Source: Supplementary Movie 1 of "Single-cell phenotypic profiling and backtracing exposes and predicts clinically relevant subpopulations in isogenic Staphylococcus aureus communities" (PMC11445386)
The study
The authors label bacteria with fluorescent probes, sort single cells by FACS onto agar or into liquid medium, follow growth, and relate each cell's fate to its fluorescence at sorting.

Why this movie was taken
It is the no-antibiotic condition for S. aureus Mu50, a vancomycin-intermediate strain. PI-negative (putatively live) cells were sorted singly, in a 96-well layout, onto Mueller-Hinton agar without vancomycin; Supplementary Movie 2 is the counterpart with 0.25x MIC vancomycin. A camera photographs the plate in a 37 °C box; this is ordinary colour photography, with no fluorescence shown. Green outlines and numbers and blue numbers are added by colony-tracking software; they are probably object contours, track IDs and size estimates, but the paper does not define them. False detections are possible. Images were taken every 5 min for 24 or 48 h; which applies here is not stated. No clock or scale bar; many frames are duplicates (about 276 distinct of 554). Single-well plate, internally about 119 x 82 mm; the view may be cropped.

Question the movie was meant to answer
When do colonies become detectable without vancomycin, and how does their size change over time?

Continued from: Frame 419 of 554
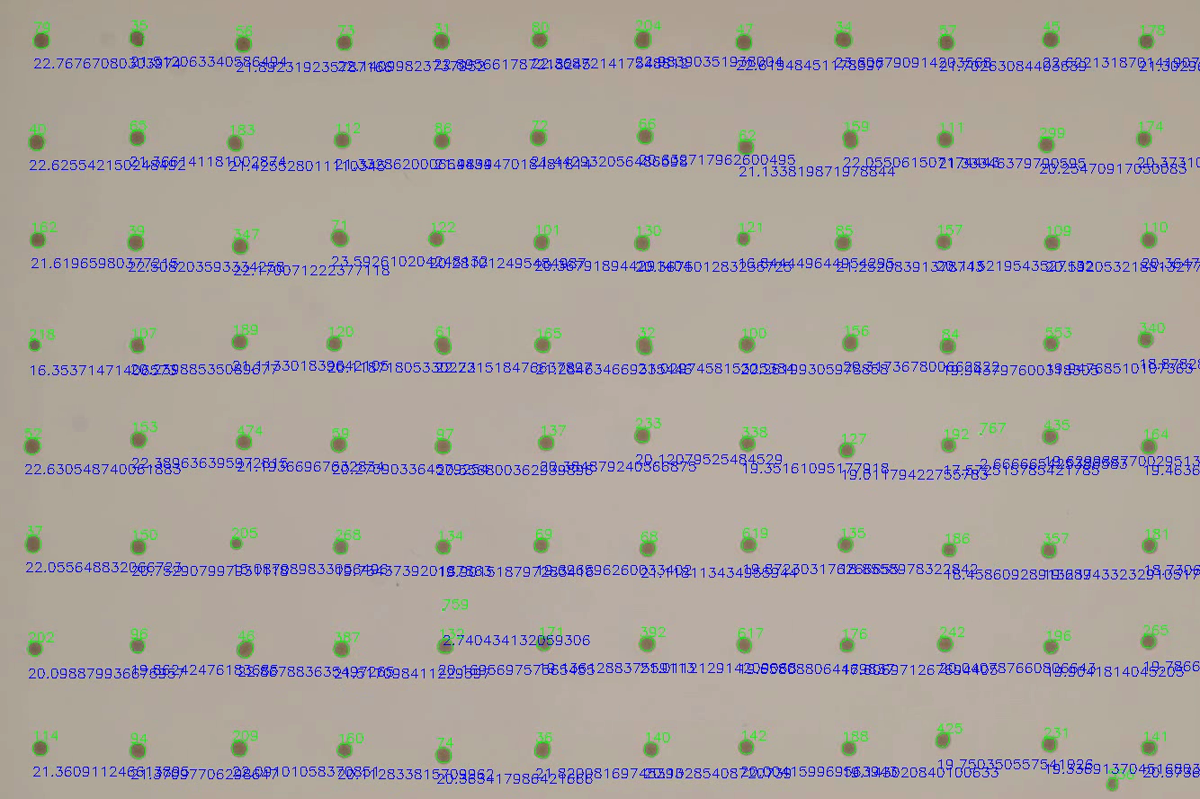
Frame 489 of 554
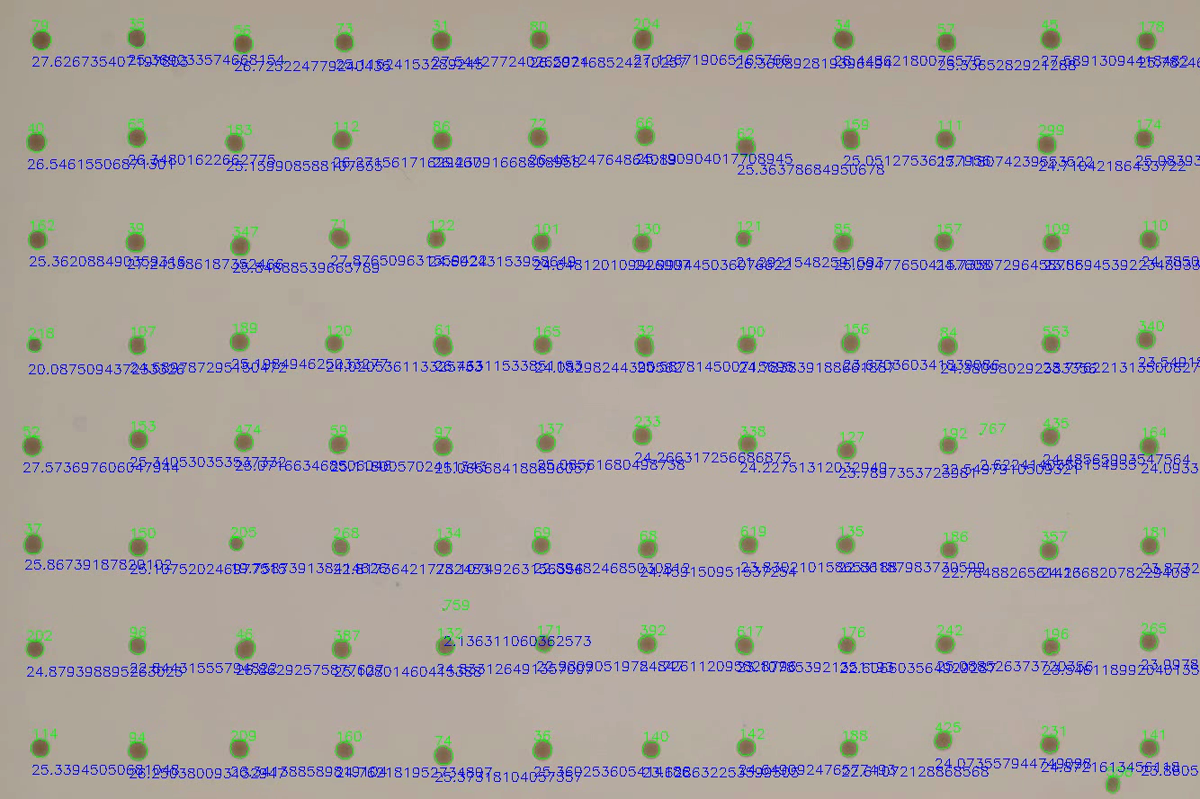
The Mu50 colonies are still enlarging, so their rims probably keep enough nutrients and oxygen for division and have not reached a growth plateau. Tracks 127 and 71 gain 4.8 and 4.3 (to 23.8 and 27.9), but their larger gains partly reflect stepwise size updates: averaged over all 96, width rises by about 17%, again roughly a tenth more slowly than before. If size is diameter-like, 127's area has roughly doubled since frame 349, about 12 h, which suggests that depletion and acid are a moderate, gradual brake.

Neighbour competition is at most weak: interior 127, 233 and 121 gain 4.2 to 4.8, like edge 114, 202 and 52 (4.0 to 4.9), and the edge colonies as a group widen only slightly more. Late clones 205 and 218 gain about 4.6 and 3.7, keeping pace or slightly behind, as expected if an early delay persists.

The centres continue to absorb more short-wavelength light with no further loss at long wavelengths, consistent with continuing carotenoid build-up in the crowded older cells. Off-array 759 and 767 do not grow. The corner disc does, widening by roughly a third, and it differs in tint from the neighbouring array colonies, so a contaminant is possible.

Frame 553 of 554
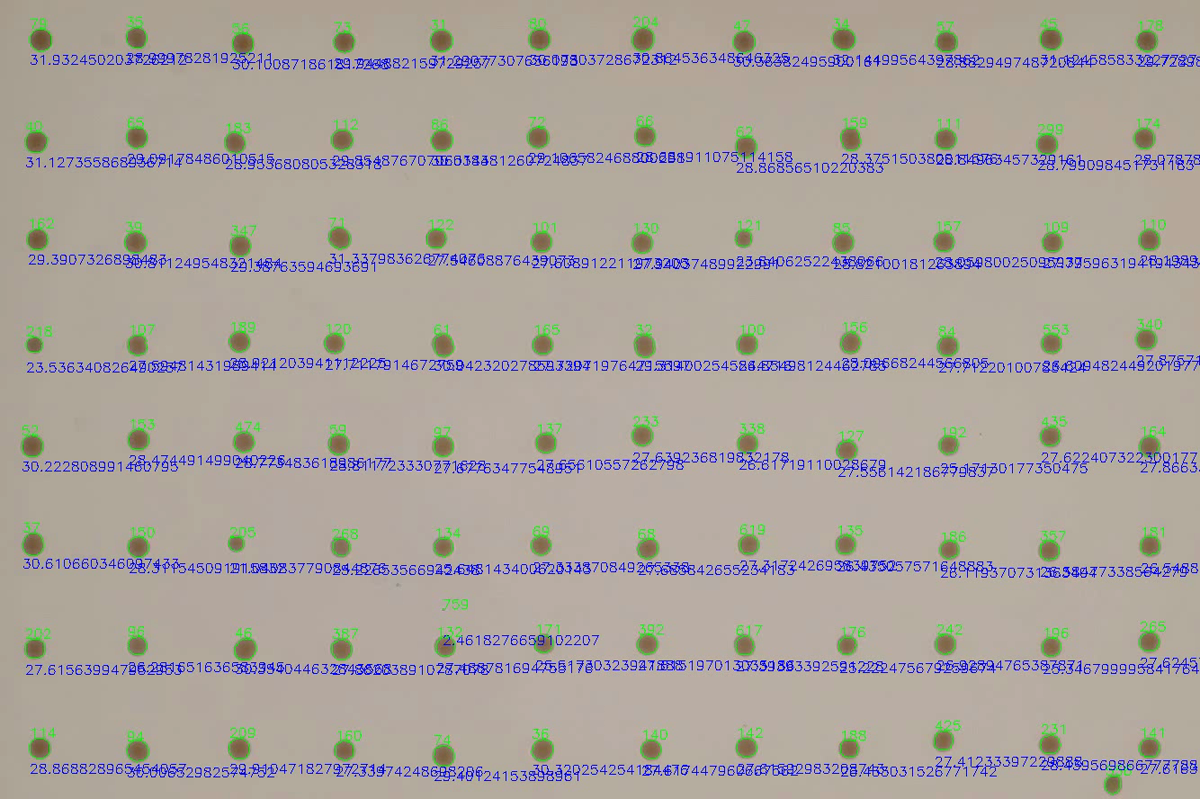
The Mu50 colonies are still spreading at the end of the movie, so their rim cells have not exhausted the nutrients and oxygen they need to divide. Track 127 gains 3.8 (to 27.6) and 71 gains 3.5 (to 31.3); averaged over all colonies, the pace is close to that of the previous interval. If size is diameter-like, 127's area rises about 1.34-fold, or 0.4 of a doubling, in about 5 h. Several tracks, such as 159 and 114, barely change over the last 20 frames while 127 and 218 step up, so those pauses are probably software steps rather than a plateau.

Edge colonies 52, 202 and 114 (gains of 2.7 to 3.5) do no better than interior 127, 233 and 71 (3.4 to 3.8), so competition remains unproven over this interval. Late clone 218 gains 3.5 but, at 23.5, stays among the smallest. All 96 founders have produced lasting, separate colonies, a strong drug-free baseline.

Their centres end strongly tinted, having lost more short-wavelength light at constant long-wavelength darkness, so pigment probably kept accumulating while the rims spread. Speck 767, briefly retracked as 823, is no longer labelled, and 759 does not grow. The corner object has become a smooth oval colony about three-quarters as wide as the rest, and its tint still falls outside the range of the array colonies.

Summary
Single PI-negative Mu50 cells founded colonies at all 96 positions on drug-free agar. Each probably passed through a short lag, then divided unseen while its non-motile daughters built a clonal heap. The images keep changing from frame to frame, with no sign of repeated pairs, so 5 min per frame (about 46 h in all) is the likeliest clock. On it, no array was visible at frame 71 (about 6 h), colonies emerged from about frames 118–141 (10–12 h), and most of the array was filled by frame 164 (13.5 h). Typical sizes then rose from about 4–8 at frame 211 (17.5 h) to 8–15 at 279 (23 h), 15–24 at 419 (35 h) and 22–32 at 553 (46 h).

Visible outlines widen roughly in proportion to the readings, so size is probably diameter-like. Nearly steady widening fits growth led by a well-fed rim while crowding slows the interior, which the movie cannot show. The mean rate of widening falls gradually, by about a third between frames 211–276 and the end, without a plateau. From about frame 349 the centres absorb more and more short-wavelength light while their long-wavelength darkness stays level, probably carotenoid accumulation. Mu50 doubles more slowly in broth than a related vancomycin-susceptible strain (37 against 26 min, PMC4879404), but no other strain is shown here.

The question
The movie answers most of it: the order of events is clear, and absolute times depend on the 5-min spacing. Regular array spots are absent at frame 71 and present at about 70 sites by 141; the median site becomes measurable near frame 138 (11–12 h), and nearly all do so by 158 (13 h). Seventeen to 20 doublings at 37 min would take 10.5–12 h, which supports this clock; 5–6 h would need implausibly fast division. Software labels lag behind visible colonies and include false early detections, so they are poor onset times. Frames 211–553 show continued enlargement: track 127 goes from 10.7 (279) to 19.0 (419) and 27.6 (553), and track 218 from 8.1 to 16.4 and 23.5. Units are undefined, readings sometimes step, and a lighting change just after frame 277 inflates sizes slightly. If the array has standard 9-mm spacing, final colonies are roughly 2 mm wide and their radius grew at about 25 µm/h after frame 279. In Movie 2, with vancomycin, only about 42 colonies are visible by the end, and most emerge at about frames 228–288, so the drug plate shows both fewer and later colonies.

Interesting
1. Small colonies may have different causes. Tracks 121 and 202 match at frame 279 (about 9.9), but 121 ends near 24 and 202 near 28; 121 spreads the least of all 96. Track 218 gains nearly as much as 127, suggesting mainly delay. Confidence is moderate for the difference and low for cause, which could be heritable variation, local agar or cell state. Restreak, re-time and sequence these clones.

2. Edge clones may have more nutrients. From about frame 282 to the end, edge colonies widen about 6% more than interior ones on average, a small difference that single intervals are too short to show clearly. Confidence is low to moderate because warmth and optics could contribute. Vary spacing, rotate plates and map temperature.

3. The off-array corner object is almost certainly a colony. It appears as two touching spots at about frame 240 (20 h), fuses, and widens steadily to about three-quarters of the array colonies' width. It is about 8 h later than the array, and its tint lies outside the array's range even at matched size, so a contaminant is likelier than a stray Mu50 cell, with low to moderate confidence. Pick it, identify it by MALDI-TOF and compare its genome with Mu50.

